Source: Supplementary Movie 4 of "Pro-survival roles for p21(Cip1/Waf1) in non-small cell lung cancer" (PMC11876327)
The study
The authors use human non-small cell lung cancer cell lines with wild-type TP53, with or without the CDK inhibitor p21, and follow proliferation, cell cycle arrest and response to chemotherapy by imaging.

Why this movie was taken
It is one of a set of four long-term movies comparing p21 wild-type and p21 knockout NCI-H1944 cells given vehicle or drug. This one shows p21 wild-type cells given gemcitabine, which targets DNA synthesis (5 µM in the methods). Cells were imaged for 1 day without drug, drug was present for the next 3 days, then it was washed out and imaging went on in normal medium for 24 days. Single panel, label-free transmitted light (greyscale) from an automated live imaging system; no fluorescent marker is shown. The clock at lower right reads hours:minutes, from 00:00 to 672:11; 169 frames, about 4 h apart. By the stated schedule, drug goes in at about 24 h and is removed at about 96 h. Scale bar 100 µm.

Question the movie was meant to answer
What happens to the number, shape and behaviour of the cells before, during and after drug exposure?

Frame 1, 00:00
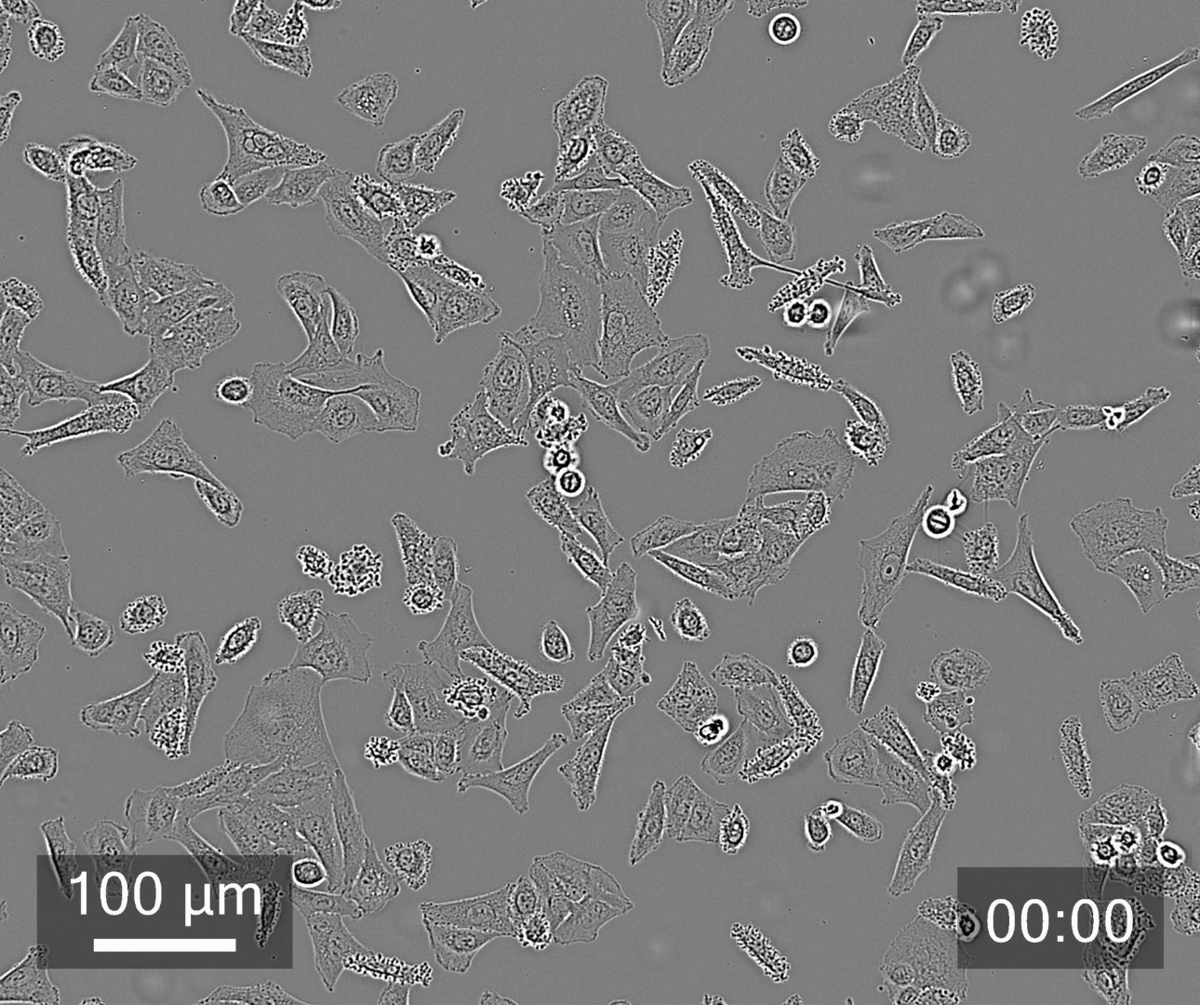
These are NCI-H1944 cells, a human lung cancer line that keeps wild-type p53 and, here, its target p21. They grow attached to the dish, and each cell flattens in interphase, copies its DNA in S phase, then rounds up to divide. Gemcitabine will attack the S-phase step: in other cells its metabolites deplete nucleotides and are built into DNA, stalling replication forks. The damage signal can stabilise p53, and p21 then blocks the CDKs, so the movie asks whether these cells arrest, die or resume dividing once the drug is gone.

At this point, before any drug, the population is sparse and actively cycling. Cells sit singly or in small epithelial-like islands with much bare substrate left to fill. One rounded cell shows a dark bar across its middle, a metaphase plate seen edge-on, and a nearby pair of bright round cells may be new daughters. Other rounded cells could be mitotic, loosely attached or dying; one frame cannot say. Most spread cells are modest in size, with a visible nucleus and nucleoli, while some are narrow and coarsely granular, probably less well spread. A few are already very broad and flat, so large size alone will not prove a drug effect later.

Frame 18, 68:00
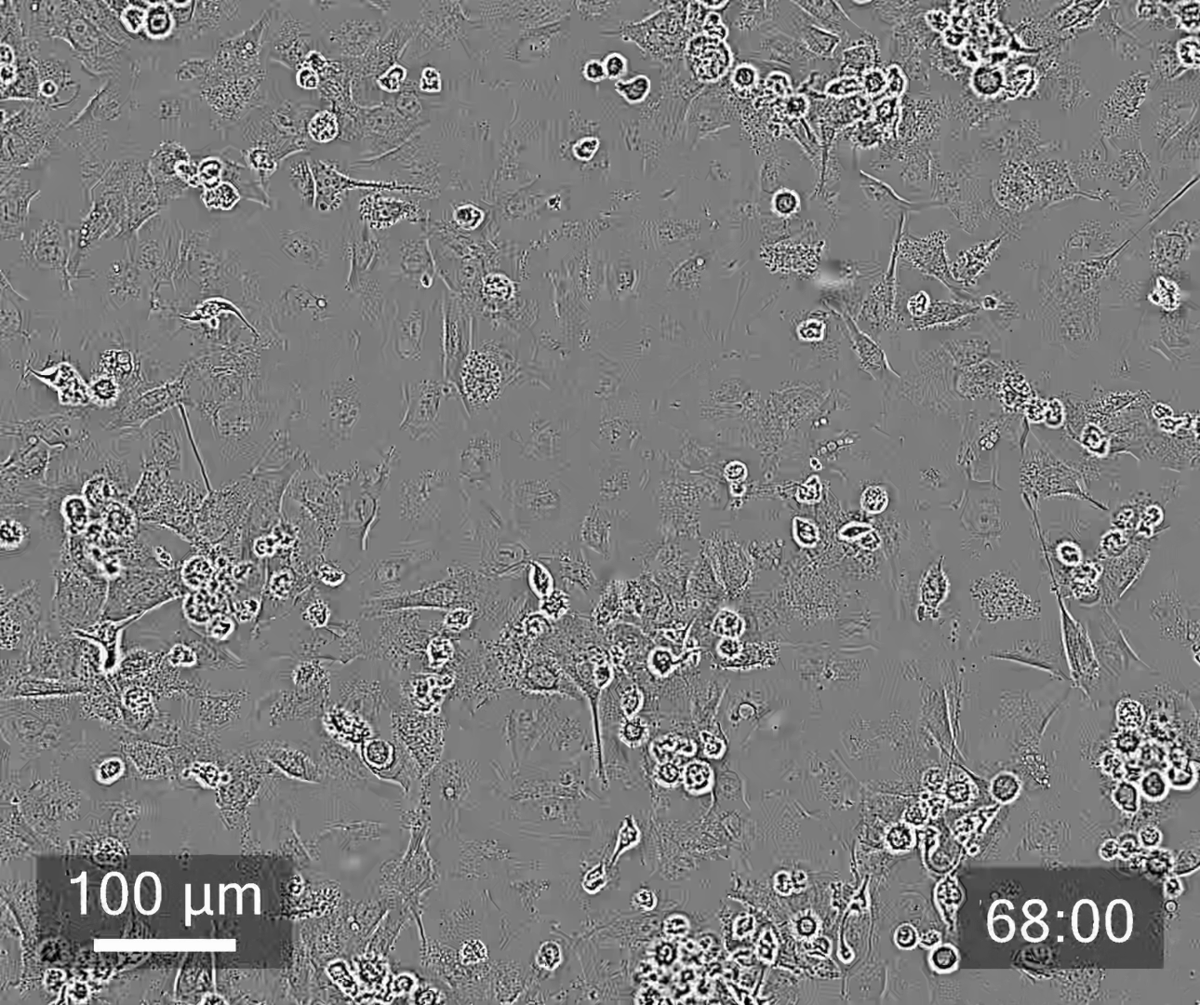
The population has gone from growth to a mixed drug response: many cells are rounding up and probably dying, while the rest stay attached and become very flat. Before drug, metaphase plates and fresh cell pairs at 8 to 16 h show active cycling, and the islands spread over most of the bare substrate by 24 h. For about the first 20 h of gemcitabine the cells went on spreading, closing most remaining gaps by 44 h, with no wave of loss. Between 44 and 68 h, clumps of bright, rough-edged round cells accumulated, some cells shrank onto thin tails as if losing adhesion, and after 60 h the attached layer began to open up again.

That delay fits a drug that harms cells only as they try to copy DNA, with damage building before death. Rounded cells alone do not prove it: vehicle-treated p21 wild-type cells in the companion movie carry about as many at 68 h, but scattered over an intact layer, so the clumping and the thinning are the drug-specific signs. Without a death marker, apoptosis is inferred. The survivors' broad, faint bodies and nuclei suggest growth without division, which p21-mediated arrest would explain, though confluence may also slow cycling.

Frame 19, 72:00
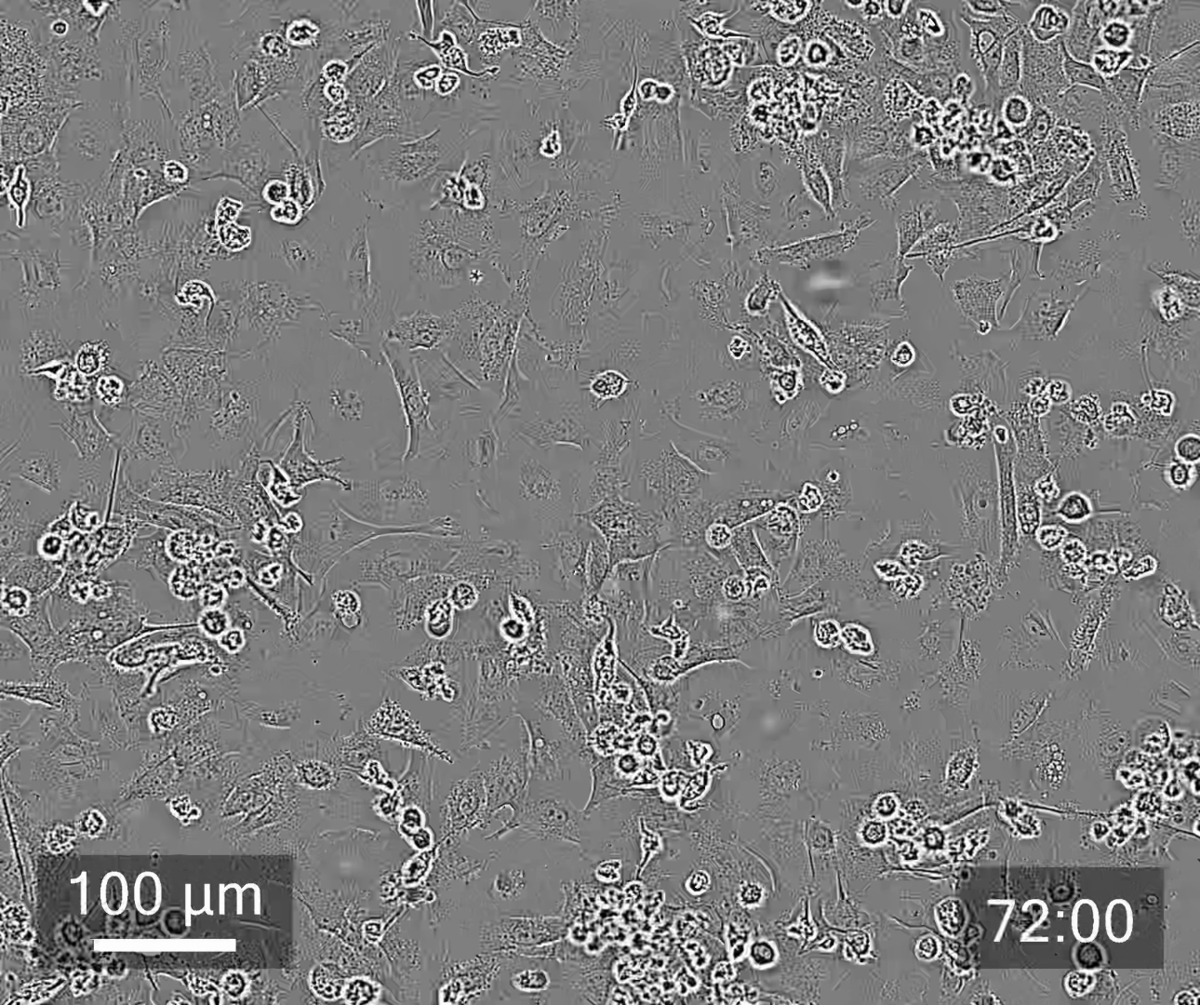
Halfway through the drug exposure, the same split response continues: cells keep rounding up and probably dying, while the attached cells stay flat but still move. The main clumps of rough-edged round cells persist in roughly the same places, and the one at the bottom edge looks larger. Four hours is longer than a normal mitosis usually lasts, which supports reading most of them as dying or loosely attached, though a few smooth round cells could be in mitosis.

The monolayer beneath has not broken up, so losses are patchy, perhaps because cells reached S phase at different times. Some survivors are clearly active: near the lower-right clumps, long thin processes now run between groups where none did before, showing that the cytoskeleton still works. Blocked cycling need not stop migration. A nearby flat cell has become more filled with round vesicles, which could reflect stress or engulfed debris; the frames cannot distinguish these. I see no clear division.

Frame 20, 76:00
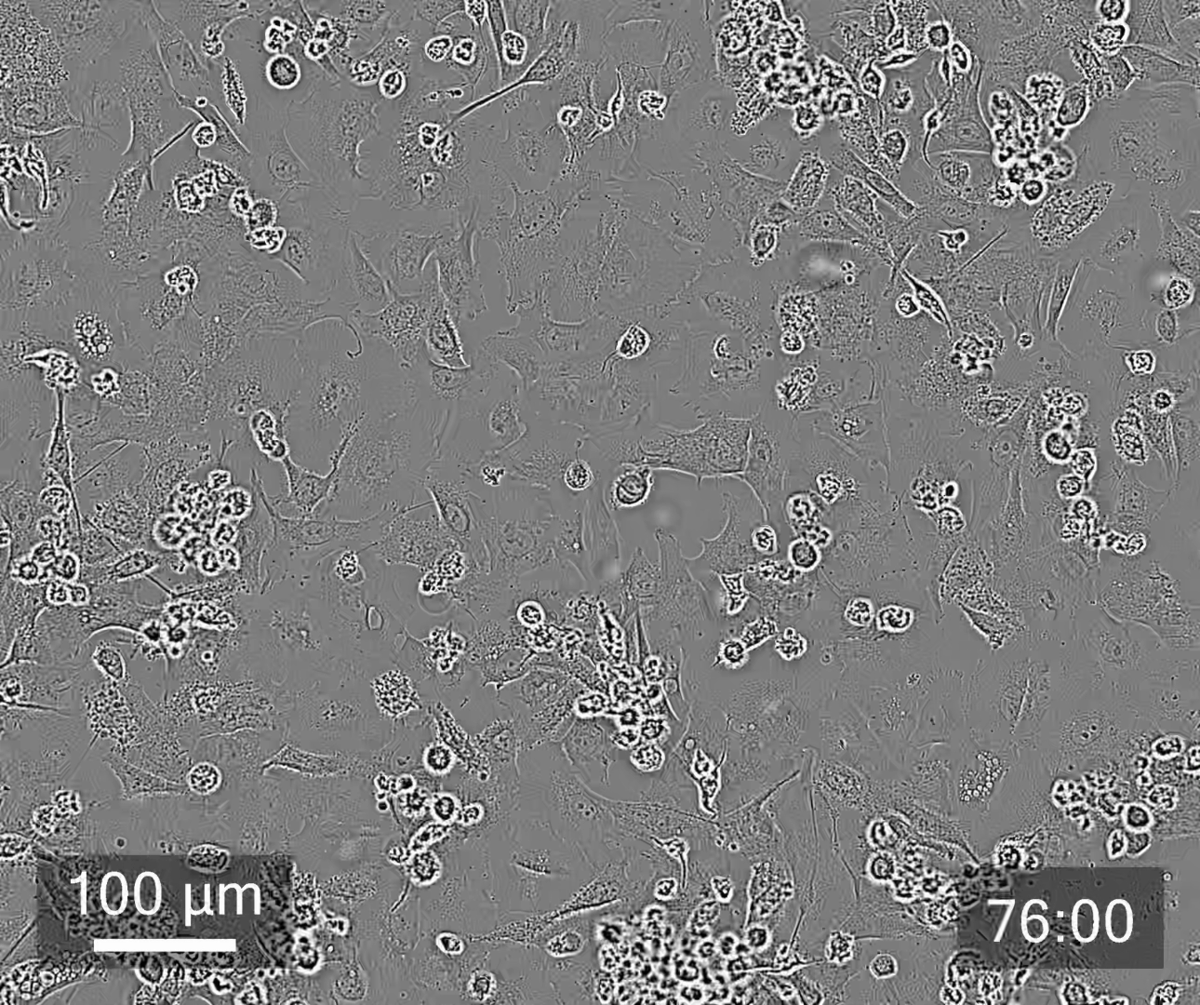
The response keeps moving the same way, with no sudden loss: damaged cells gather as rounded clumps while flat survivors go on changing shape. The large clumps persist and the one at the bottom edge looks more tightly packed. An isolated pair of round cells near the centre still sits side by side without spreading, though new daughters usually flatten within a few hours, so I favour stalled or dying cells over a completed division.

The long processes joining the lower-right groups are gone, so those contacts were short-lived; retraction or loss of adhesion could explain this. Near the centre, a flat cell has a taut, inward-curving edge beside a smooth area that is probably bare. Such edges form when contractile actin pulls between anchored points, so some survivors probably still generate tension. A vesicle-filled cell, probably the one noted earlier, is now displaced with distinct round vacuoles, yet remains attached, so vacuolation has not brought immediate detachment.

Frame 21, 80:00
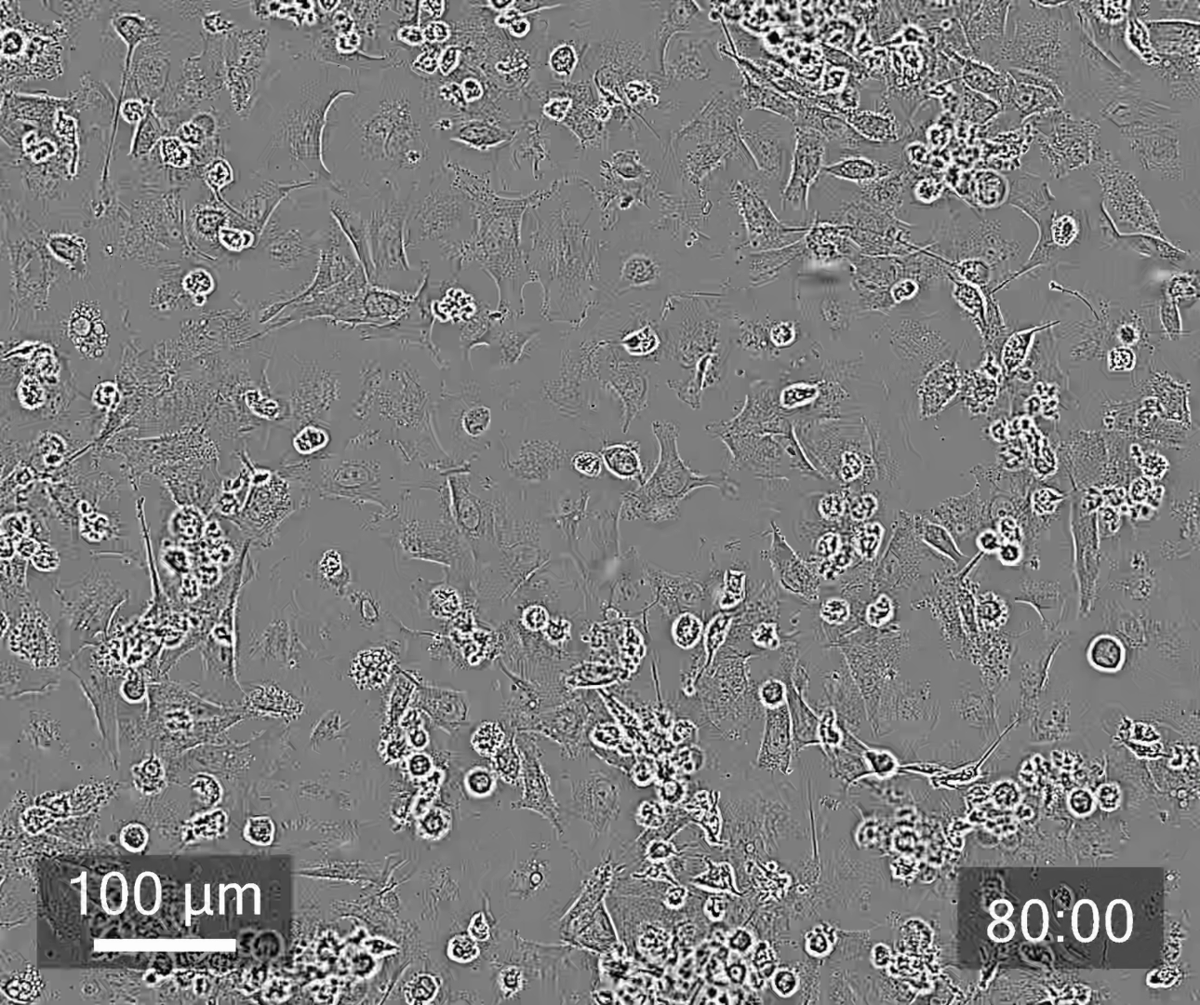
The attached survivors are still remodelling their shape and contacts, while the rounded population persists without any sudden wave of loss. Near the lower-right clumps, a compact, high-contrast cell and a narrow spindle-shaped neighbour are now strung together by taut processes reaching toward flat cells. Such links therefore come and go rather than simply disappearing, as my last note implied. They could be migrating cells under tension, or shrinking cells held by their last adhesions.

The conspicuous vacuole-filled cell nearby is no longer recognisable, so it may have detached, collapsed or moved. The central round pair still has not spread, further weakening the case for newly formed daughters. The upper-right clump has shifted by several tens of micrometres, suggesting loose attachment or transport by cells beneath it. One large, smooth round cell has appeared at the right: mitotic entry is possible, but without visible chromosomes or daughters, swelling or detachment is equally plausible.

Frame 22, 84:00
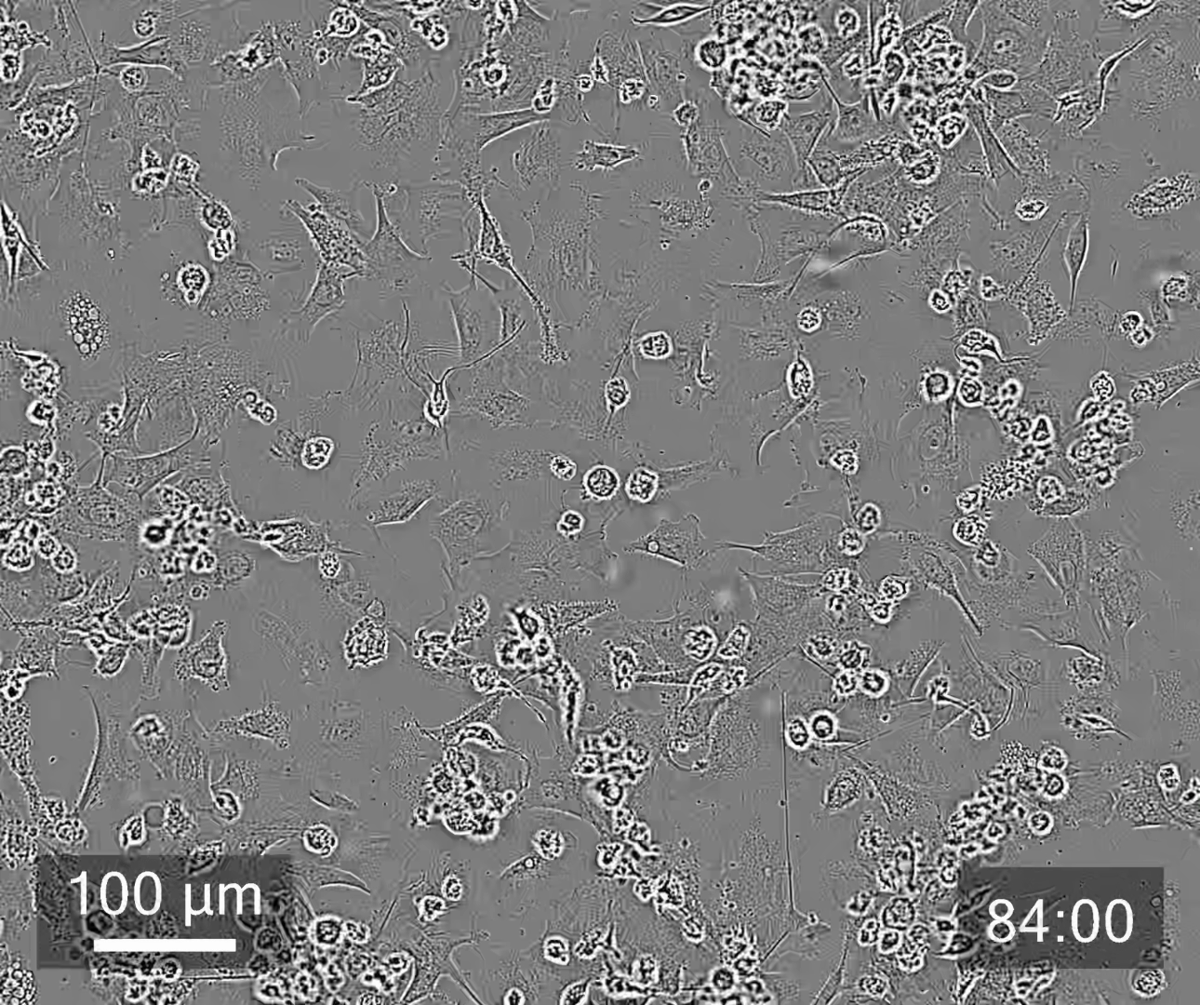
The damaged population is being regrouped more than visibly lost: rounded cells gather into tighter clumps while attached survivors pull and crawl around them. Below the centre, a compact mass of rounded cells has drawn out into a chain running toward the bottom edge, and looser cells to its left now form a dense cluster. Flat neighbours probably drag these weakly attached cells, although adhesion between the rounded cells or fluid movement could contribute.

Several survivors in the upper half are now spindle-shaped with long, thin processes. A straight process or cell edge near the lower-right clumps now spans roughly 150 µm, about twice its earlier length, suggesting tension between distant anchors. The taut chain seen nearby at 80 h has been rearranged.

The large smooth round cell at the right is no longer there. It could have divided, respread or drifted off, and the flat and spindle cells nearby cannot be identified as its daughters. A vacuole-filled cell near the left edge remains attached, again separating vacuolation from prompt detachment.

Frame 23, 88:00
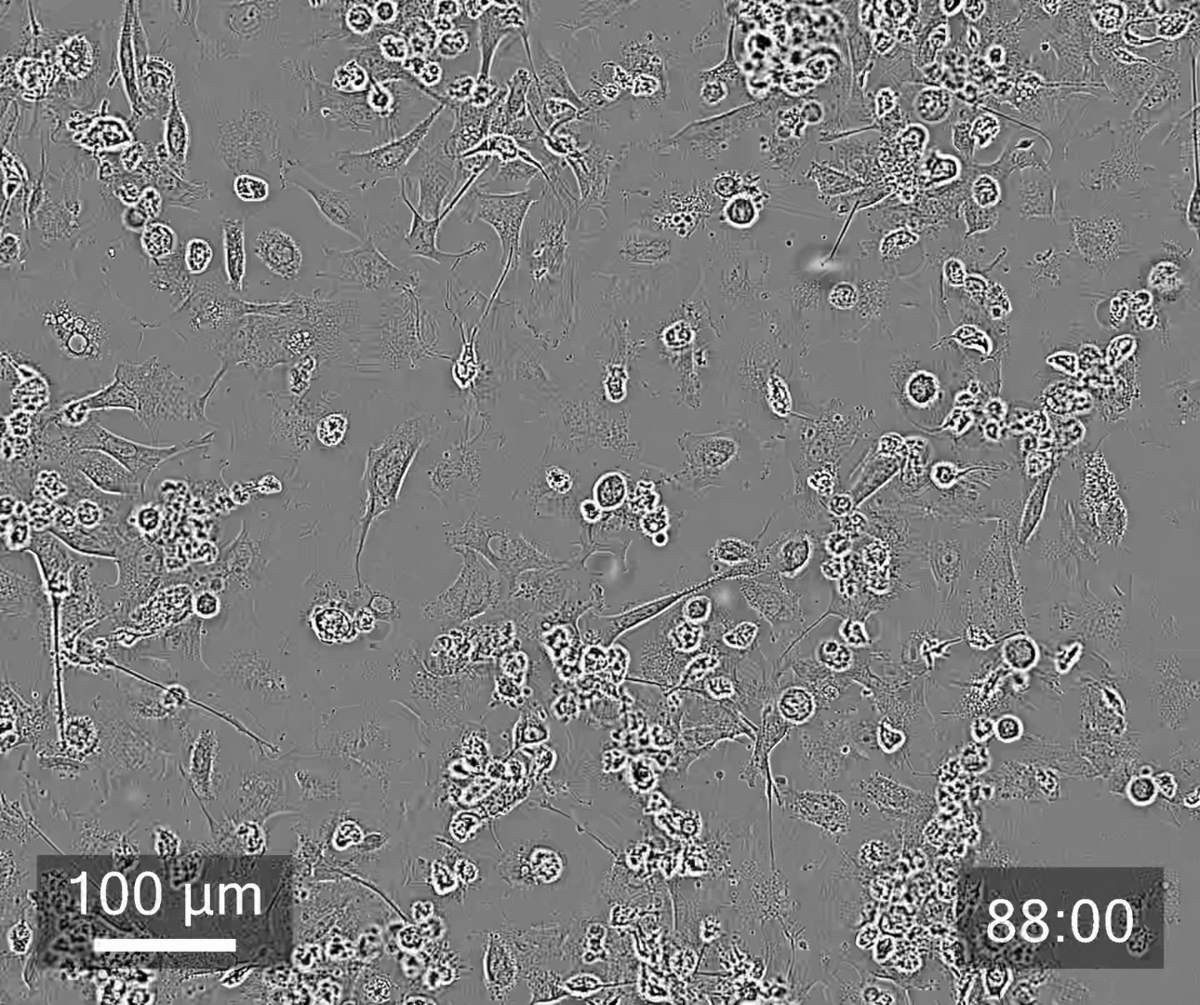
The rounded cells are still being dragged together and pulled apart by a mobile attached layer, with some further signs of cell breakdown. The lower-right clumps have drawn into a nearly continuous column, while one of the two upper-right clumps has loosened into smaller groups, so these aggregates are not fixed.

Near the centre, one member of the unspread round pair remains smooth and the other is no longer clearly distinguishable. Rough pieces and small spheres now sit around that spot, suggesting blebbing or fragmentation, though neighbours could have drifted in.

The roughly 150 µm line near the lower-right clumps now has a compact, branched cell at its upper end and a tail about half as long. It was therefore probably a cell process, perhaps retracting as its owner contracted. New long, taut processes near the left edge and a spindle cell of about 130 µm show survivors still generating tension after about 64 h of drug, with no clear division.

